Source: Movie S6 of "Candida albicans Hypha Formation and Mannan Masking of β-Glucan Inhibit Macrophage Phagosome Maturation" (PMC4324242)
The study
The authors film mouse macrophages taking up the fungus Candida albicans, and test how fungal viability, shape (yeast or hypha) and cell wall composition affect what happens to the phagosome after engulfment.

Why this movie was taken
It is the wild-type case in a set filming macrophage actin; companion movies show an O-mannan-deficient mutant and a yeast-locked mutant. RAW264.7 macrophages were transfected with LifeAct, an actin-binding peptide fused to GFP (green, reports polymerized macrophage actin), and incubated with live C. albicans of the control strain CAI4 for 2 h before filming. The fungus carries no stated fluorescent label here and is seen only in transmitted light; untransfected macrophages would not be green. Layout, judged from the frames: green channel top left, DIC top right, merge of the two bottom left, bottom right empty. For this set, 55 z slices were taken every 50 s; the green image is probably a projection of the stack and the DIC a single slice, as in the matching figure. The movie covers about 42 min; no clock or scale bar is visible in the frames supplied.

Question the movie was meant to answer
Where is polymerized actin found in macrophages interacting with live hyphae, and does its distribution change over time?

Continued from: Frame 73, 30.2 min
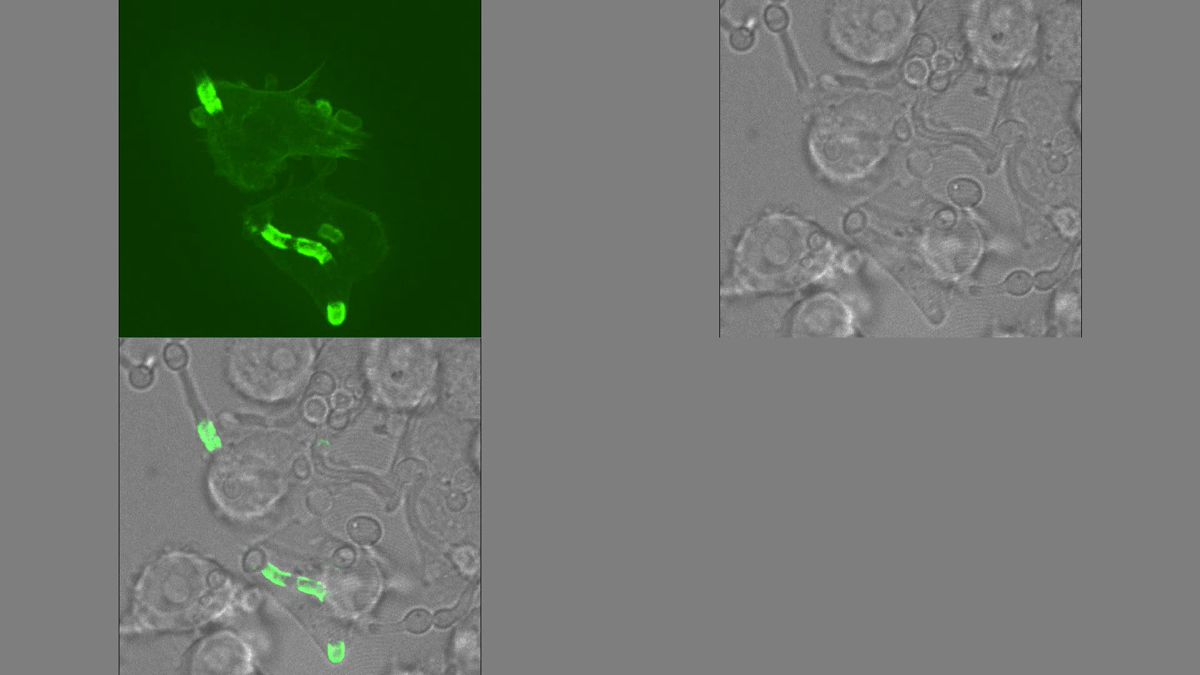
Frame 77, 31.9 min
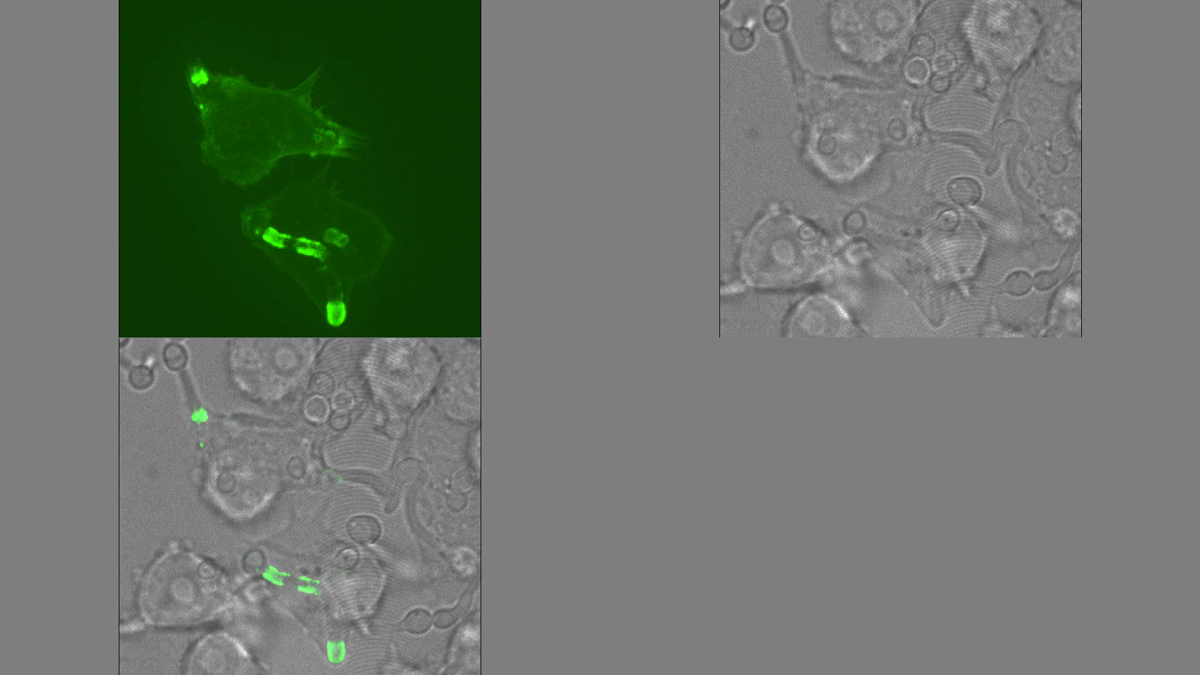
The upper macrophage loses its blebs and moves its collar actin back outward. At 31.1 min blebs are still present, including a large clear bulge beside the collar and a brightly rimmed one at the far end, while a thin fringe extends from the collar toward the mother yeast. By 31.9 min these blebs are gone, probably pulled back by actomyosin rebuilt beneath their membrane, and the cell margin spreads alongside the hypha. Over the same 50 s the dense band clears, leaving only a small spot deeper along the shaft, and a compact knot condenses where the fringe was. The knot's edge lies more than half a yeast's width nearer the mother yeast than the dense band's edge, so the rim retreat was temporary. At 23.5 min the surviving knot was a spared remnant of the collar; here it is largely new assembly beyond it. The rim can therefore restart polymerization as the inner shaft loses it, perhaps because the two compete for nucleators or actin. The yeast remains uncovered.

The lower macrophage keeps its sleeve segments and corner cup, while a faint patchy shell returns around its marginal yeast and a weak track reappears toward the corner.

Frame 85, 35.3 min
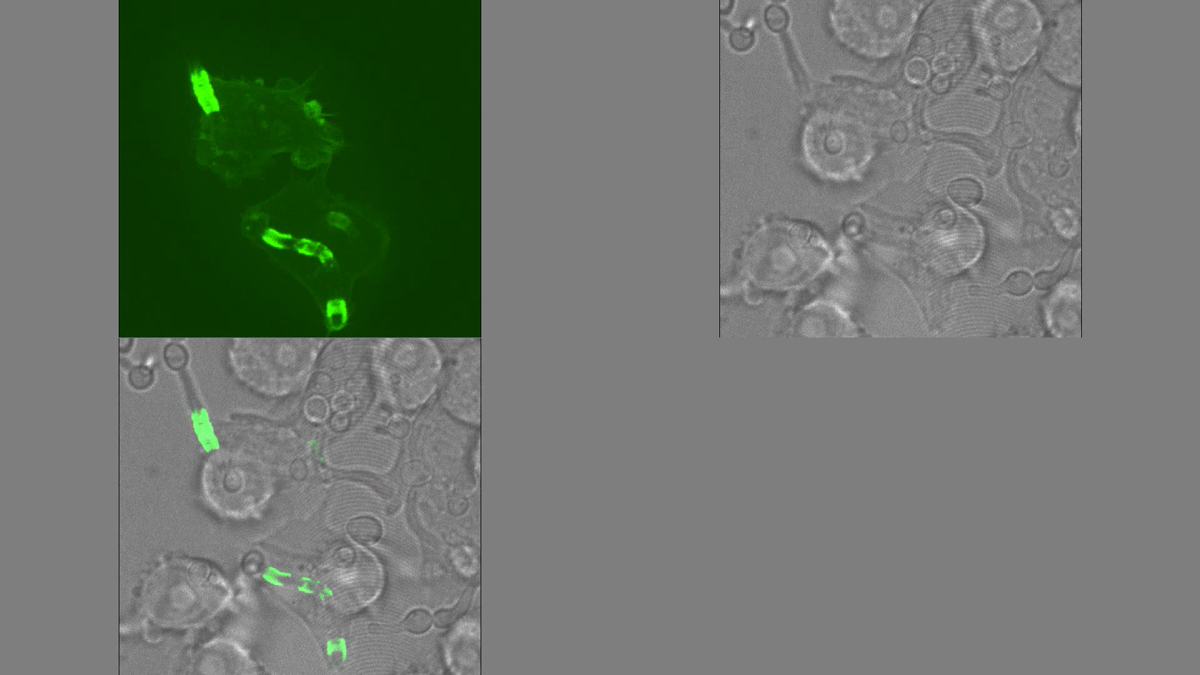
The upper macrophage rebuilds its collar a second time, again from the outer knot inward. The knot lengthens into a dense sleeve by 35.3 min at about the same pace as in the first regrowth, while its outer edge shifts little and the mother yeast stays uncovered. With collapses about 8 min apart, each followed by regrowth over minutes, the entry rim probably retains the signals that nucleate actin and reseeds the shaft. No closed outline like the one at 26.0 min has appeared deeper in the cell. Blebbing resumes during this regrowth: at 33.6 min a large bleb stands on the margin beyond the collar and smaller ones line the rounded body. At the opposite end spiky protrusions persist until 34.9 min, then give way to rimmed blebs, so the recovery from blebbing lasted only a minute or two. Contraction or stress probably recurs while the collar keeps growing.

The lower macrophage shifts actin within its corner cup: LifeAct thins at the closed outer end and stays strong toward the cell body, leaving a hollow barrel. Filaments are probably clearing around the presumed hyphal tip. Its long-hypha segments persist, while the third dims.

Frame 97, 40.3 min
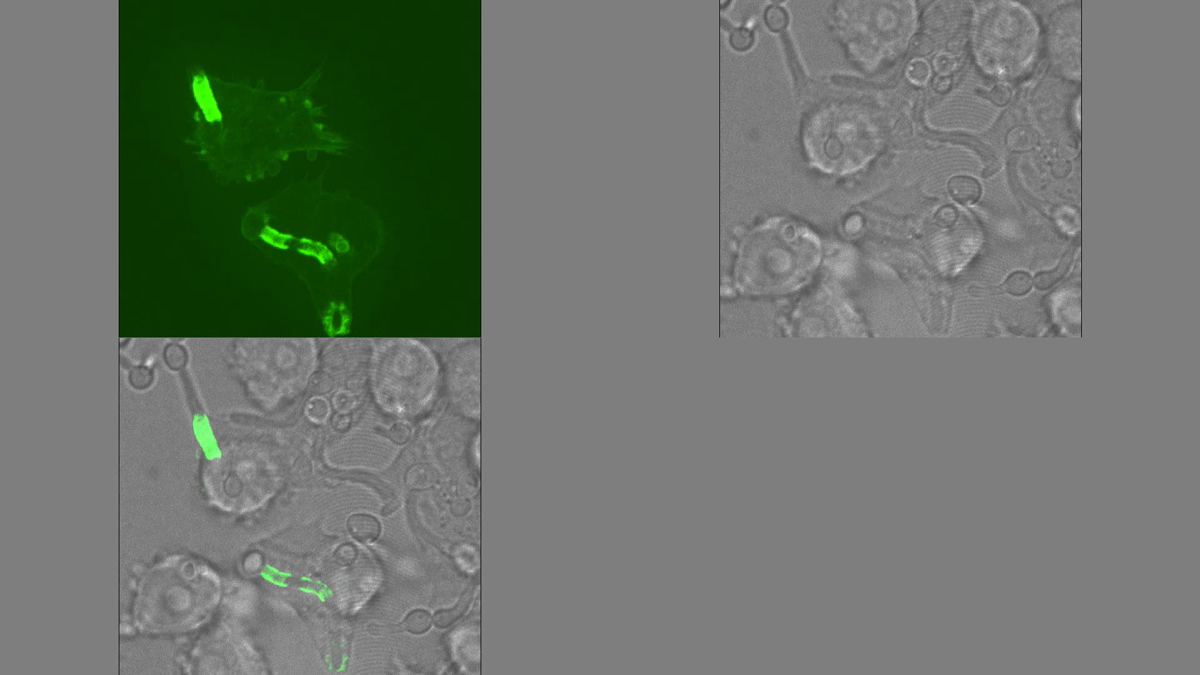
The upper macrophage runs a third cycle of collar collapse and regrowth. Its dense sleeve breaks in two at 37.0 min, and by 37.8 min the deeper fragment has gone, leaving only the outer knot, which then lengthens inward to a solid collar by 40.3 min. This collapse follows the last by about 6 min, so the roughly 8 min spacing is not a fixed clock. Disassembly again takes a minute or two and regrowth longer, supporting a stable nucleation site at the entry rim. The mother yeast remains uncovered. The large blebs are gone by 36.1 min, though smaller bulges reappear before giving way to short spikes.

The lower macrophage reshapes its corner barrel by 36.1 min into a beaded ring that persists, suggesting discrete actin clusters around the presumed hyphal tip. Its long-hypha segments stay put while the marginal yeast's shell comes and goes. At 40.3 min the third segment becomes a small ring closer to them, probably because that hypha tilted or actin moved along it.

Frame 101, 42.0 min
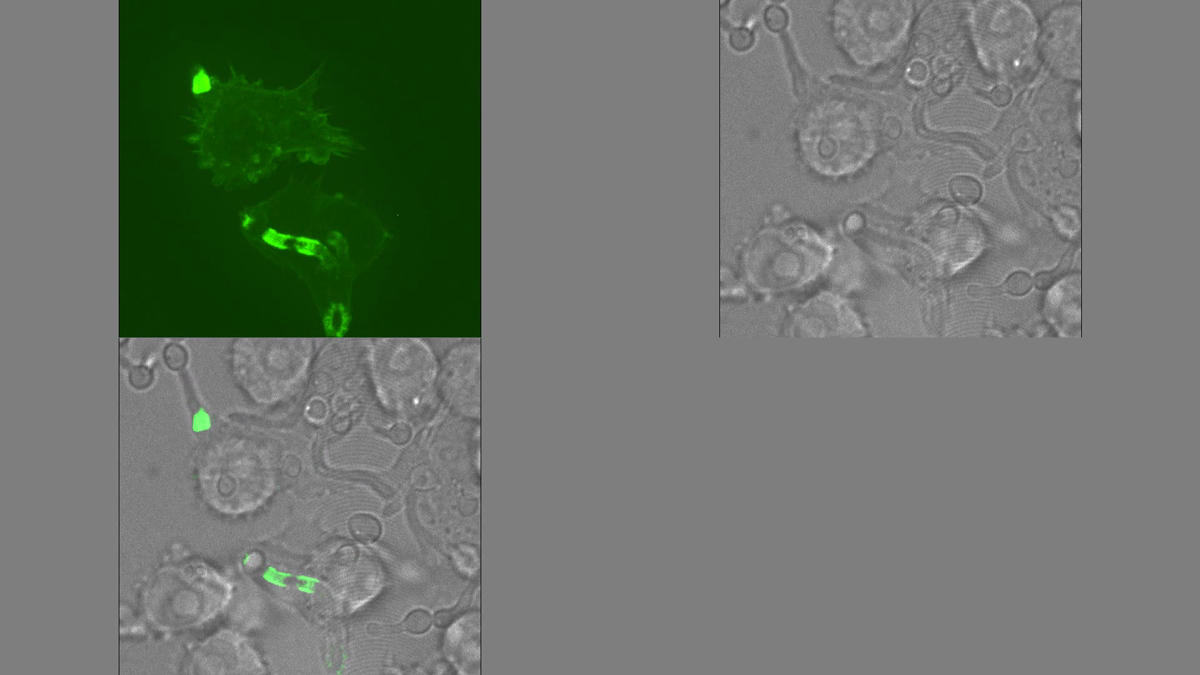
The upper macrophage collapses its collar a fourth time. The dense sleeve is notched but still full length at 41.2 min; by 42.0 min only the outer knot remains, its edge almost unmoved and the mother yeast still uncovered. Full collapses have come roughly 8, 6 and 4 min apart, but the partial loss at 16 min preceded the first by about 7.5 min, so any quickening is tentative. As the collar clears, a rimmed bleb at the opposite end disappears and LifeAct-positive spikes spread around the margin. Spikes also accompanied the first collapse, so disassembly may release actin for cortical assembly, or a shared signal may drive both.

The lower macrophage keeps its two long-hypha segments, while its beaded corner ring dims as its outer end reaches the edge of the field, the third segment's ring fades to a faint arc and the marginal yeast's shell shrinks to an outer spot. The corner actin has advanced by more than a yeast's width since it formed, consistent with a hypha still growing beneath it. Over 42 min, then, actin concentrates at discrete sites along hyphae, some persistent and others repeatedly dismantled and rebuilt, without visible completion of the upper cell's uptake.

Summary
Macrophages normally polymerize actin to drive membrane around a particle, then shed it as the phagosome seals. Here hyphae keep actin at particular stretches for tens of minutes. The upper macrophage starts with a thick LifeAct collar on a hypha whose mother yeast lies outside. The collar's outer edge drifts inward over the movie, with reversals, and the yeast is never covered, so uptake appears stalled. The collar sheds its inner end at 16 min, then collapses to an outer knot four times (23.5, 31.9, 37.8, 42.0 min), regrowing inward at a similar pace after each of the first three. The 31.9 min knot is largely new actin, formed beyond the old edge. The cell also rounds up from 26 min and blebs, singly from 22.7 min, mostly between 28 and 35 min and again at 41 min. The entry rim probably retains or restores nucleating signals while the inner shaft loses its filaments.

The lower macrophage holds two sleeve segments nearly in place from 9.2 min, with actin around a presumed hyphal tip changing from crescent to barrel to beaded ring. A yeast that first overlapped this site moves away around the cell without a bright actin shell. Actin around the marginal yeast repeatedly appears and vanishes. Disassembly and assembly are therefore controlled locally, even within one cell.

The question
Polymerized actin concentrates in collars or segmented sleeves along hyphae, at the entry site on a partly outside fungus, and around a presumed hyphal tip; the cortex is much dimmer. Its distribution does change: sleeves segment (0.0 versus 9.2 min), the upper collar collapses and regrows (23.5, 31.9, 42.0 min), and the tip cup remodels, while the two lower segments persist from 9.2 to 42.0 min. In other RAW macrophages, actin cuffs mark the neck of partly engulfed hyphae and last at least 90 min (PMC5897098); the lower segments resemble that stability, the upper collar does not.

The movie answers clearly that actin is local, and both persistent and dynamic. It answers only partly where this lies relative to sealed phagosomes, because a projection without a membrane or outside-fungus marker cannot show closure. Only two expressing cells are visible.

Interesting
1. The collar collapses at intervals of roughly 8, 6 and 4 min and each time restarts from its outer rim. This could reflect a stable nucleation site with delayed inhibition. The cycling is clear; quickening is tentative, since a partial loss came about 7.5 min before the first. Test it by filming more cells for longer, with Arp2/3 or formin inhibitors and phosphoinositide reporters.

2. One macrophage keeps fixed actin segments on a hypha while actin flashes on the yeast beside it (16.0, 23.5, 38.6 min). Local wall exposure, curvature or membrane sealing could set the difference. The contrast is fairly certain, though missed planes may explain some flashes. Test it with a membrane marker, β-glucan labelling and faster volumetric imaging.

3. The corner cup advances steadily, by about a yeast's width in 30 min, while reshaping into a beaded ring (1.7 to 42.0 min). A growing hyphal tip may push membrane outward and provoke actin assembly; the beads could be podosome-like clusters, which form when macrophages cannot complete engulfment (PMC9329332). Confidence in a growing tip is moderate: DIC shows a tube in this corner, but the ring reaches the edge of the field. Test it with wall-labelled fungus and by stopping hyphal growth during filming.

